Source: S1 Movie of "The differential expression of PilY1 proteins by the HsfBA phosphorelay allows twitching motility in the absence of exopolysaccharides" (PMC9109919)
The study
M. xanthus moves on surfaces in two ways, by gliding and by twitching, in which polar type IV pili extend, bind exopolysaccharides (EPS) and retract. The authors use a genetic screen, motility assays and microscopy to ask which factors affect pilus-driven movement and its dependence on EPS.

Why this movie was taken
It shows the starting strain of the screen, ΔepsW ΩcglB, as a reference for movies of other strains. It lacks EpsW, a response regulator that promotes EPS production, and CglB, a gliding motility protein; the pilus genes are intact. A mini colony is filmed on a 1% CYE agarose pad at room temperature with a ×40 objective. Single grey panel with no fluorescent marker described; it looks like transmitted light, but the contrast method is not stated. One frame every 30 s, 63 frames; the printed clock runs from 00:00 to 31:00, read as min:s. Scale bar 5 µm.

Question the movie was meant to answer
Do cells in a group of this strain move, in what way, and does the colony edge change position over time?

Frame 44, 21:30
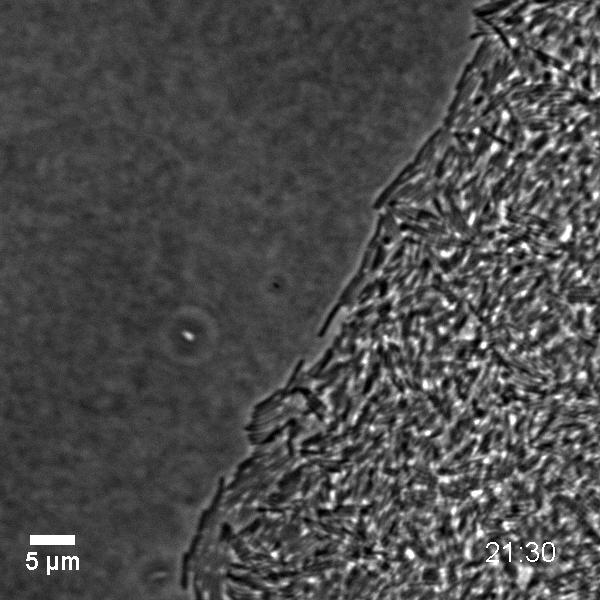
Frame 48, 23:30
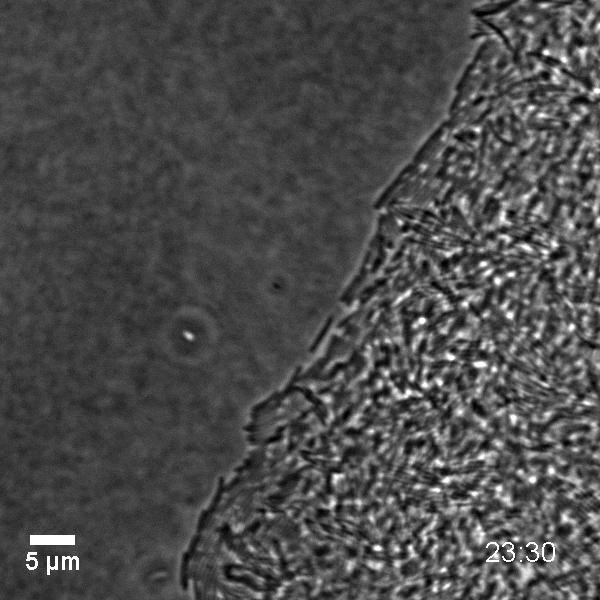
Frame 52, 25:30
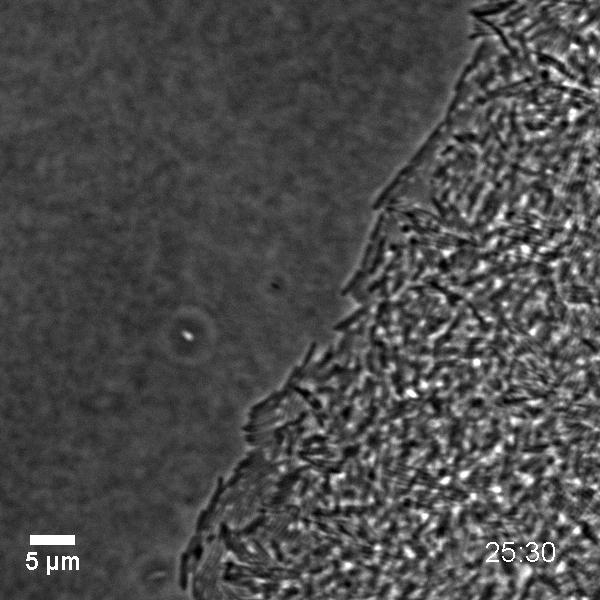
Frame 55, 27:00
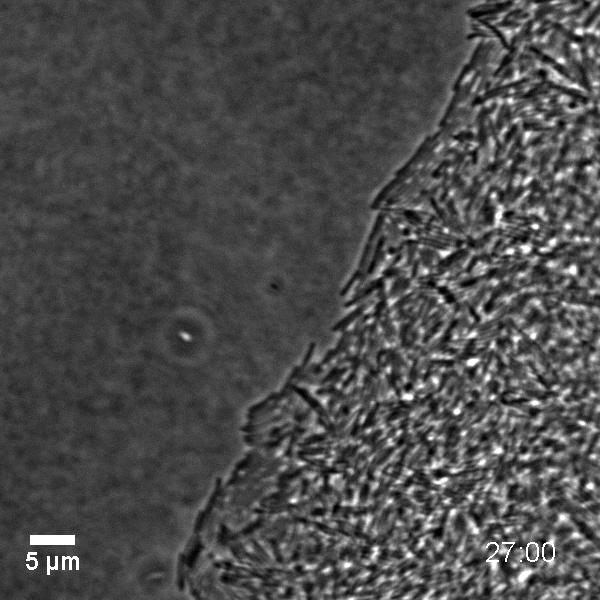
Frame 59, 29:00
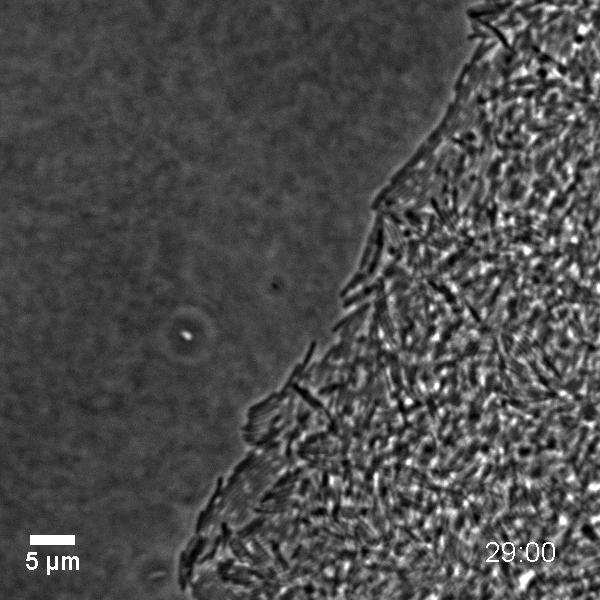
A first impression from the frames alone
One edge cell detaches from its row, accelerates along the margin, then stops, slips back and stays parked. Seen: the rod separates from the rod above it and slides about 2 µm, then about 3 µm more, with steps rising from about 0.3 to 1.1 µm per 30 s. A gap stays open at its trailing end. It then stops against the rod ahead, backs up about 0.5 µm and stays parked for minutes. Established: pilus pulls are intermittent, and CglB loss should disable gliding. Inference: the open gap argues against a push from directly behind and favours a pull from ahead, so this is the best candidate in the movie for working pili in a strain expected to have little EPS. The acceleration on approach could mean that grip improves as a neighbour comes within pilus reach.

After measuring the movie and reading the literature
One edge cell slides, overlaps its neighbour, stops
At the edge of a bacterial colony that cannot spread, one rod-shaped cell (the only one tracked) slid about 6 µm along the margin with a gap opening behind it, tucked in beside the next cell and stayed put; a pull by its pili fits but was not seen, and the paper already says pili are active in this strain.

What is missing comes first: no pili are visible here, one cell was tracked, and the pilin-less comparison film is too short to settle the cause.

Myxococcus xanthus twitches by throwing out pili from a pole, sticking them to sugars on a neighbour or the ground, and reeling in. This strain has pili but little of that sugar, and it lacks a gliding protein, so its colony does not spread. The first reader picked out one edge rod that seemed to haul itself along the margin.

The slide is real. After drift correction the 4.2 µm rod moved 2.1 µm between frames 44 and 49 and 3.6 µm more by frame 53, slipped back about 0.7 µm, then stayed parked with step noise of 0.09 µm. A kymograph agrees. From frame 45 there is bare agar behind it.

Three details need changing. The rod was already advancing from about frame 35, while touching its row. Its speed was jerky, with 0.9 µm in one step and none in the next, and showed no significant relation to the gap ahead (p = 0.33, ten steps). It did not stop end-on: its front slid beside or under the next rod, and the fastest steps came as they met. So the claim that grip improves near a neighbour has no support.

What moved it? The gap rules out a push from directly behind for the later slide. A pilus pull fits, and I give it 0.65. Drag by inner cells is the main rival at 0.25. A strip just inside the rod stayed nearly still in most of the rod's large steps, and the same method follows the rod itself well enough; but in one step the strip moved with the rod, and in another partly so. Capillary or adhesive relaxation is a minor rival.

The comparison strain helps at group level: interior correlation over 5 min is 0.92 without pilin and 0.45 here. At the edge it does not settle the matter: strong change in 0 of 9 segments against 17 of 102. In a suppressor film, one isolated rod stayed still while cells near others moved.

The paper already says what matters: this strain moves erratically because its pili are active, without net movement, and this is lost without PilA. About 10% of wild-type EPS remains, and the model figure draws pili gripping a neighbour. EPS-negative cells are known to move by pili on other surfaces. What is left is one measured example.

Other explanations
1. Passive drag or squeeze by pilus-powered inner neighbours: about 0.25. For: the interior churns; contact at the start and end; the inner strip follows the rod in step 45 and partly in step 51. Against: no co-movement in the other large steps (46, 49, 50, 52), and patch flow deeper inside is at most 0.25 µm. Not excluded: cells replaced within 30 s, or static halo texture, could hide flow.
2. Capillary or adhesive relaxation as two cells align: about 0.07. For: the last fast steps coincide with overlap. Against: about 2 µm was covered with a 2-3 µm gap ahead. Not tested in a pilus-less film long enough.
3. Residual gliding despite CglB loss: about 0.02. The ΔpilA ΩcglB film is nearly still.
4. Artefact (drift, splice, focus): about 0.01. Frame jitter is under 0.1 µm, and neighbours do not share the motion.

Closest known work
Nearest: PMC9109919 (source, opened in passages): same strain and movie; reports erratic pilin-dependent movement in groups without net spreading. Left as new: only the measured path of one edge rod.
PMC3016331 (opened in passages): EPS-negative, gliding-defective cells move by pili as single cells and randomly in groups on polystyrene in methylcellulose, pilA mutants do not, and EPS-negative cells did not move on 0.3% agar. Differs in surface.
PMC4731782 (opened in passages): tracked EPS-negative cells with a broad speed distribution; cites earlier stick-slip movement in S motility. Differs in isolated cells and medium.
PMC13584747 (opened in passages): about 10% of ΔpilU cells make rare, short-lived moves with little net displacement. Different mutant, 0.5% agar.
PMC7668184 (opened in passages): labelled pilin shows pili as retractile hooks; EPS-independent twitching on coated glass.
PMC4671073: abstract and introduction passages only; EpsW promotes EPS.

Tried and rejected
- Automatic line-fit tracker lost the rod at frame 45; replaced by seeded fits, checked by kymograph and strip correlation.
- First speck tracking was wrong, corrected in a check.
- Unregistered S2 correlations swung between 0.59 and 0.99 because of about 2 px frame jitter; registration removed this.
- Square-patch flow as a drag test failed its own control, recovering 0.40 of 1.11 µm on the rod; replaced by rod-aligned strips, which pass the control in most steps.
- Speed against gap: not significant.
- Edge stability, S1 against S2: below 0.7, 17 of 102 against 0 of 9, inconclusive; below 0.9, 77 of 102 against 2 of 9, but focus, contrast and scale differ between the films.
- Whole-edge strips show other edge cells shifting; the rod is the clearest case, not the only movement.
- Searches for the stick-slip primary paper did not return it.

